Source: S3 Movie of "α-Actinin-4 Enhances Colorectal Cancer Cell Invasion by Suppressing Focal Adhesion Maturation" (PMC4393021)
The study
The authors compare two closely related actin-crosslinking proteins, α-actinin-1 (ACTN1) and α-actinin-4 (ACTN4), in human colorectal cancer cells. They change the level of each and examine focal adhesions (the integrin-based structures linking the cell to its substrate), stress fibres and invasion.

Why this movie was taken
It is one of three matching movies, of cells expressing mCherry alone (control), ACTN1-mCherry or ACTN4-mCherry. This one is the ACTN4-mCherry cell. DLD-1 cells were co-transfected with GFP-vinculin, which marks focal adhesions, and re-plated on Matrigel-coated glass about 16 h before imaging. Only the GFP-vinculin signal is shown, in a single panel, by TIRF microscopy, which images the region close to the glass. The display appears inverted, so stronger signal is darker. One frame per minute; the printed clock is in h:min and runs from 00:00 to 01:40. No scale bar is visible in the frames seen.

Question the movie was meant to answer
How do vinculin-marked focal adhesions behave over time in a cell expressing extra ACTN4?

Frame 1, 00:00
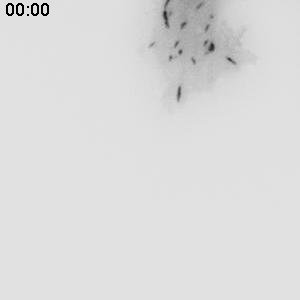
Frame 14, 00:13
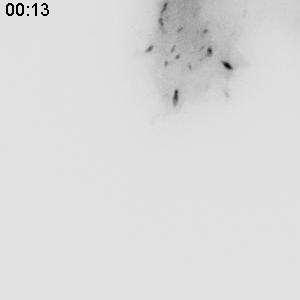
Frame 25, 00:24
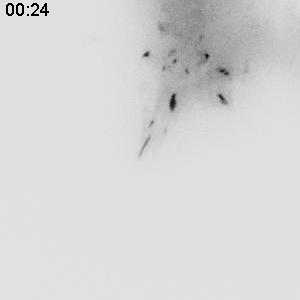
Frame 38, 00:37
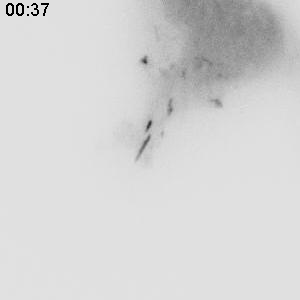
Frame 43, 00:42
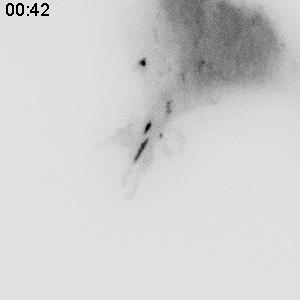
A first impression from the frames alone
One substrate site may serve the cell for the whole movie, first as front grip and finally as rear anchor, losing and regaining vinculin. The notes treat the old protrusion adhesion and the late rear streak as separate. Followed frame by frame, they lie on one continuous, slow path. The strong adhesion thins and beads (frames 32-43), regains some vinculin (about frames 49-58), fades to a faint streak (frames 61-75), then becomes distinct again (frames 78-95) with a broadly similar long axis. Late in the movie this path runs nearly parallel to that of the faint spots left far behind, so it looks like field drift over a fixed site. The cell would then pass over one long-lived site rather than fully dismantle it. From other work, adhesions can persist as fibrillar forms or re-form on remodelled matrix; either is inference here. The weak link is the faint interval around frames 63-75.

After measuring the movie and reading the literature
One old cell grip outlasts its usual cycle
In one moving colon cancer cell, one of 13 early grips on the substrate stayed clearly visible at one fixed place for 100 minutes while losing most of its vinculin, and was left outside the cell in its old outline; a ring-shaped grip in the control cell faded and refilled in place.

What could not be tested comes first. Only vinculin is labelled, so what persists at the site, whether molecules are exchanged, and whether the site bears force are all unknown. Each condition is represented by one cell.

A focal adhesion is usually pictured as a short-lived object, built near the front, held, then dismantled. The source paper scores its movies in this way and reports that extra ACTN4 shortens the holding and dismantling phases. The first reader proposed that one adhesion in the ACTN4 cell outlives this cycle.

For that one adhesion the observation holds. The field drifts by about 33 pixels. With drift estimated from the other adhesions only, the early protrusion adhesion and the late rear streak fall on the same place, within about two pixels across the axis. Abandoned spots drift alike to within about two pixels. In the weak interval the vinculin contrast falls from 126 to about 16 grey levels, yet random boxes in the same frames scatter by only about 3. The outline is retained, correlating 0.85 in the faint interval and 0.96 after the cell has left.

Other parts of the story shrink on testing. The first regain is absent. The late one is a rise in contrast of about 1.45-fold, while raw brightness at the site does not rise, so thinning of the cell around it may explain it. From about frame 94 the streak lies outside the cell and fades, so it looks like a remnant rather than an anchor.

Nor is it the rule. All 13 early sites followed in this movie faded below 35% of peak; 4 rose again, and only this one stayed clearly above background. Over three movies, 24 of 73 sites showed some later rise, more than shifted positions give in two movies but not in the ACTN1 movie. Twenty of the 24 came near or to background in between, so re-formation is not excluded for them.

Two better-kept sites occur elsewhere. A ring in the control cell fades, stays above background, and refills in its own shape as a new protrusion reaches it; one ACTN1 site does the same more weakly. A second ACTN1 site was lost to background and an adhesion returned about 4 pixels away. A control case means ACTN4 is not required.

The likeliest explanation is a fixed scaffold, on which vinculin comes and goes. This is published for beta5 integrin and paxillin in myoblasts, where Matrigel suppressed the networks concerned. What is left as new is the setting. Imaging an integrin with vinculin would decide.

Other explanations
1. Disassembly and re-formation on a primed patch: about 15% for S3, since contrast never reaches background. Favoured over persistence for S2 site A (falls to z about 0, returns shifted) and not excluded for most of the 24 automatic events.
2. Two unrelated adhesions joined by drift or chance: about 4%. Registration excluding the site, matched outline and unbroken kymograph speak against it; the 2 px mismatch with left-behind spots is the remaining slack.
3. The late regain is only the cell edge thinning around a constant structure, or a fold: about 60% for the regain. For: raw core falls while flanks fall more; folds cross at f80-86. Against: contrast to the brighter flank still rises x1.45 and most front adhesions dim in the same interval. It does not threaten persistence.
4. Inert debris or scar: about 3%. It brightened, thinned and beaded like an adhesion.
5. Fibrillar adhesion: untested; it does not lengthen or slide inward after registration.

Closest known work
PMC10920918 (Lukas et al., Nat Commun 2024; opened), the nearest: focal adhesions lose paxillin while the beta5-integrin scaffold keeps its size, shape and intensity for about 105 min, becoming reticular adhesions or retraction fibres; paxillin reloads when a cell respreads over it. Same: fixed scaffold, loss and reloading of a plaque protein, remnants left behind. Different: C2C12 myoblasts, integrin imaged directly, paxillin rather than vinculin; they use Matrigel to suppress alphaVbeta5 networks, and the present cells are on Matrigel, so that integrin cannot be assumed. Left as new: only the setting (colorectal cancer cells on Matrigel) and residual vinculin at the site throughout.
PMC8610420 (Sherrard et al., eLife 2021; opened): front-formed adhesions stay fixed to the substrate as Drosophila follicle cells pass over and typically disassemble before the rear arrives. Same: fixed site. Different: in vivo epithelium; the passages read show no fade and refill.
PMC9462884 (abstract only): tensin3 and fibrillar adhesions, the first reader's route. PMC6639384 (abstract only): about 40% of paxillin and vinculin stays bound for over half an hour.

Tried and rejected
Tests needed and not possible here: integrin or matrix label, photobleaching or turnover, traction, ACTN4 dose, further cells. Drift: real (about 33 px) and explains the apparent path, but leaves the site fixed. Loss to background at f63-75: rejected with same-frame random boxes and against the brighter flank. Regain at f49-58: not found. Regain at f86-92: contrast only; raw core does not rise. General rule of persistence: rejected, 20 of 24 automatic fade-then-rise events come near or to background. S2 site A as a persistent site: rejected. Excess of fade-then-rise in S2: not significant. ACTN4 specificity: not supported, since the control shows a case. The overlap of early sites with late spots (7/15, 10/41, 4/28) includes overlapping detections. Global gain or focus: adhesions do not change together. Adhesion saturation was not tested; the minimum grey of 0 is probably clock text. A check was only a file check.

